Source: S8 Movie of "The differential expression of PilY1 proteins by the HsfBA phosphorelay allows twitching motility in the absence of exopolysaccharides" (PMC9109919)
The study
The authors use genetics and imaging in the bacterium Myxococcus xanthus to ask what PilY1 proteins do in type IV pili, the thin surface filaments used for twitching motility. The genome encodes three PilY1 homologues.

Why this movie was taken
It is one of several single-cell movies comparing strains. These cells carry a deletion of pilY1.1 and also express PilA-D71C, a variant of the major pilin with an added cysteine. Cells in a microfluidic chamber on glass coated with carboxymethylcellulose were stained for 10 min with a cysteine-reactive Alexa Fluor 488 dye, washed, and filmed by TIRF (60x objective), which lights only the zone near the glass. The single greyscale panel shows the dye signal, reporting labelled pilin; brighter means more label. The caption calls it a "5s time-lapse series"; whether 5 s is the total duration or the interval is unclear. There are 13 frames, with no printed clock or scale bar.

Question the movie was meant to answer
In cells without PilY1.1, where is labelled pilin seen, and does its pattern change over time?

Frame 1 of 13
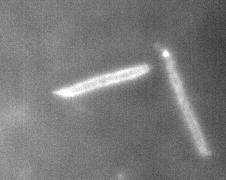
Each rod is a *Myxococcus xanthus* cell, which is known to build type IV pili at one pole, its leading pole. There, an envelope-spanning machine draws PilA from an inner-membrane pool. PilB drives polymerisation, PilT drives disassembly, and a pilus that extends, sticks and retracts pulls the cell forward. Minor pilins and a PilY1 protein are thought to prime assembly and sit at the tip. The experiment asks whether cells lacking PilY1.1, but retaining two homologues, still assemble pili and move them.

In this frame, labelled PilA-D71C marks both cell bodies. The brighter cell is somewhat stronger along its edges, as expected for label in the envelope, and toward one tapered pole. In other piliated bacteria, body label arises when labelled pili retract and return subunits to the membrane; here that may have happened during staining, though dye entering the periplasm or binding other thiols could contribute.

The dimmer cell concentrates label in a compact spot at the pole near its neighbour, and a faint, short streak projects beyond it. In earlier work, labelled PilA-D71C gathered in just such a cluster at the active pole, read as a pool of pilin feeding the pilus machines, and strains without the variant lacked it (PMC7668184). The spot is therefore probably a polar pilin pool, and the streak a labelled pilus or small bundle arising from it. One frame cannot show whether it extends or retracts.

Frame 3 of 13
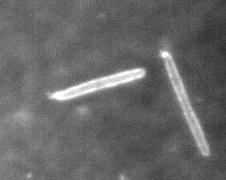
The brighter cell creeps along its long axis toward its label-rich, tapered pole, by about a twentieth of its length, while its neighbour barely progresses. A faint, short projection at that advancing pole would fit a piliated leading pole. Retraction of an attached pilus is probably pulling the cell, though no filament is seen shortening; on this kind of coated glass, cells without pilin do not move, so gliding is an unlikely motor (PMC7668184).

The dimmer cell keeps its compact spot of labelled pilin at the pole, but the signal beyond it changes. The faint streak becomes a short, brighter stub, then a diffuse haze pointing in a different direction. This fits one or more short, flexible labelled pili swinging, or extending and retracting, from a polar pilin pool; frames this sparse cannot separate these. A changing projection beside a persistent spot makes inert stuck debris less likely.

Both outlines look crisper, probably from focus, so this is not pilin moving to the edges, though it shows the dimmer cell's label is also envelope-associated.

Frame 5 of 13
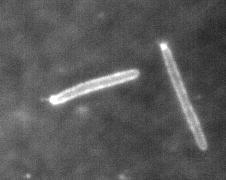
Both cells now advance with their label-rich pole in front, which supports reading these as piliated leading poles in cells without PilY1.1. The dimmer cell, which had barely progressed before, moves along its long axis by roughly a seventeenth of its length, spread across the interval. The haze of labelled pilin ahead of its polar spot persists at first, then collapses to a faint nub in the second half. This is what an attached pilus would do if PilT-driven retraction were pulling the cell, although movement begins before the haze shrinks, and a pilus swinging out of the thin TIRF zone would also vanish.

The brighter cell moves a similar distance and bends slightly. The projection at its front resolves into a thin streak, probably a pilus. Its far end travels forward with the cell instead of staying put while the cell closes in, so this filament is not visibly reeling the cell in. Other, unseen pili probably supply the pull.

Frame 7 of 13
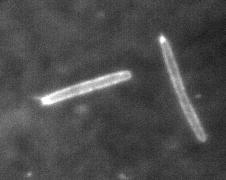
Both cells keep advancing with their label-rich pole in front, so polarity is stable without PilY1.1, but their movements differ in rhythm. The brighter cell moves steadily, by about a tenth of its length, and straightens. Its probable pilus stays attached at one side of the leading pole, keeps roughly the same length and is carried forward with the cell. This strengthens the view that this filament is not anchored and reeling the cell in; whatever moves the cell remains unseen.

The dimmer cell advances by roughly a fifteenth of its length almost entirely in the first half, then nearly stops and curves slightly. A faint streak is visible beyond its polar spot midway, then shrinks to a nub while the cell barely moves. That could be retraction without a firm surface grip, or a filament swinging out of the TIRF zone. The step-and-pause rhythm fits intermittent pilus pulls, but does not prove them.

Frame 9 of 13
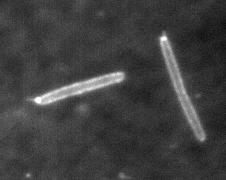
The two cells are now out of step: the brighter one keeps travelling, while its neighbour pauses and shows a short projection again. The brighter cell advances steadily by about a fourteenth of its length. Its probable pilus lengthens at most slightly and then looks a little shorter, changes too small to call extension or retraction, and is still largely carried forward. Midway, the leading pole looks forked, with a second short nub opposite the pilus. This nub then disappears and the broad polar label becomes a compact spot at the pilus base. A second pilus may have retracted or swung out of the TIRF zone, though a slight roll of the pole could also rearrange the label.

The dimmer cell barely moves. Beyond its persistent polar spot, a faint, stubby projection appears only in the second half. This fits renewed pilus extension from the same site without PilY1.1, but a filament swinging into the TIRF zone would look alike. Its appearance without forward movement suggests that no effective pull is occurring here.

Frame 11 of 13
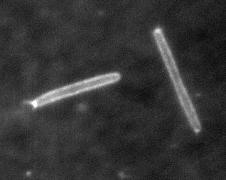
The paused cell starts moving again as its projection disappears. The stub of labelled pilin ahead of its polar spot is gone by midway, while the cell advances and straightens, covering about a thirteenth of its length over the interval. This fits a pilus gripping the surface and retracting, so the lack of pull noted before was only temporary. The pole then moves beyond where the stub had ended, so that short filament alone cannot explain the whole advance; other, unseen pili probably contribute. Its polar spot dims and spreads, perhaps as pilin disperses, or because the pole lifts in the TIRF zone.

The brighter cell slows to about a twentieth of its length. Its probable pilus again travels with it at similar length, while the leading pole bends and a nub reappears opposite the filament. That recurrence suggests a second assembly site or pilus, though a rolling pole remains possible.

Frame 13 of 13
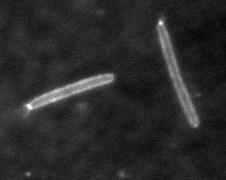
The dimmer cell now gives the movie's best hint that a pilus bears load without PilY1.1. A bright stub of labelled pilin projects obliquely from its leading pole as the cell advances and its front bends toward the stub. The stub then collapses to a compact polar spot with faint haze, and the front swings partly back while forward movement nearly stops. An anchored pilus pulling, then letting go or finishing retraction, would do this; the cell body flexing and turning the stub away is also possible.

The brighter cell advances steadily by about a fifteenth of its length, but its long-lived probable pilus disappears midway, and a faint filament then projects from the opposite side of the pole. Its front curves progressively toward that side as this happens. One pilus may have retracted as another extended and pulled the front round, or the turning front may have swung a single flexible filament across.

Across the movie, labelled pilin stays along both bodies and at the leading poles, with short, changing projections there and none clear at the trailing poles. PilY1.1 is therefore probably dispensable for pilus assembly. That agrees with earlier genetics, in which the gene cluster holding PilY1.3 sufficed alone for pili and pilus-driven movement (PMC7541494).

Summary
*Myxococcus xanthus* moves by twitching when pili assembled from membrane PilA at the leading pole stick and are retracted. Here, two cells without PilY1.1 keep labelled PilA-D71C along their envelopes and concentrated at one pole, probably the pilin pool described at active poles (PMC7668184). In frame 1 a compact polar spot with a faint streak marks the dimmer cell. By frame 5 both cells advance with the label-rich pole in front, and neither reverses by frame 13. The brighter cell covers nearly two fifths of its length and the dimmer about a quarter, while nearby surface specks shift only a few percent of a cell length, so this is not stage drift.

The brighter cell moves fairly steadily, carrying a probable pilus from about frame 5 to 11; by frame 13 a filament projects from the pole's opposite side. The dimmer cell steps and pauses, stalling around frame 9 and resuming by frame 11, as short projections come and go. If "5 s" were the whole movie, the cells would cover roughly three to five of their own lengths a minute, which seems too fast for this species, so 5 s is probably the interval and the movie lasts about a minute.

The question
Labelled pilin lies along both cell bodies, is enriched at the leading poles, and appears in short projections there. None is clear at the trailing poles. The projections change: the dimmer cell's streak in frame 1 is nearly gone by frame 5 and later ones come and go, while the brighter cell's filament (frames 5, 7, 11) is replaced or repositioned in frame 13.

The movie answers partly. Location is clear, and the pattern does change, but extension and retraction cannot be separated from filaments swinging through the TIRF zone. PilY1.1 is probably not essential for pilus assembly, as earlier genetics also found (PMC7541494). In the companion movies, wild-type cells also advance behind label-rich poles, whereas cells without PilT stay in place although short projections still appear; this points to pilus retraction as the motor here. With two cells, pilus number or efficiency cannot be judged.

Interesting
1. The brighter cell carries its probable pilus forward at similar length (frames 5, 7, 11). The filament may be unanchored, perhaps adhering poorly, while unseen pili drive movement; gliding is less likely, since cells without pilin do not move on this coating (PMC7668184). Confidence is high for the carrying, low for the cause. Faster imaging in wild-type, *pilT* and gliding-deficient backgrounds would test it.

2. The brighter cell shows a nub opposite the filament in frame 11, then a projection on that side in frame 13. The pole may hold several assembly sites, or it may roll. Confidence is low to moderate. Imaging tagged PilQ with labelled pili, in three dimensions, could separate these.

3. Both fronts bend toward a projection between frames 11 and 13: the dimmer cell's toward an oblique stub, swinging partly back as the stub collapses, and the brighter cell's progressively toward its new filament's side. A tensioned pilus may steer the cell, or body flexing may turn the filament. Confidence is low to moderate. Traction measurements on micropillars during rapid imaging, with and without PilT, would show whether force precedes bending.

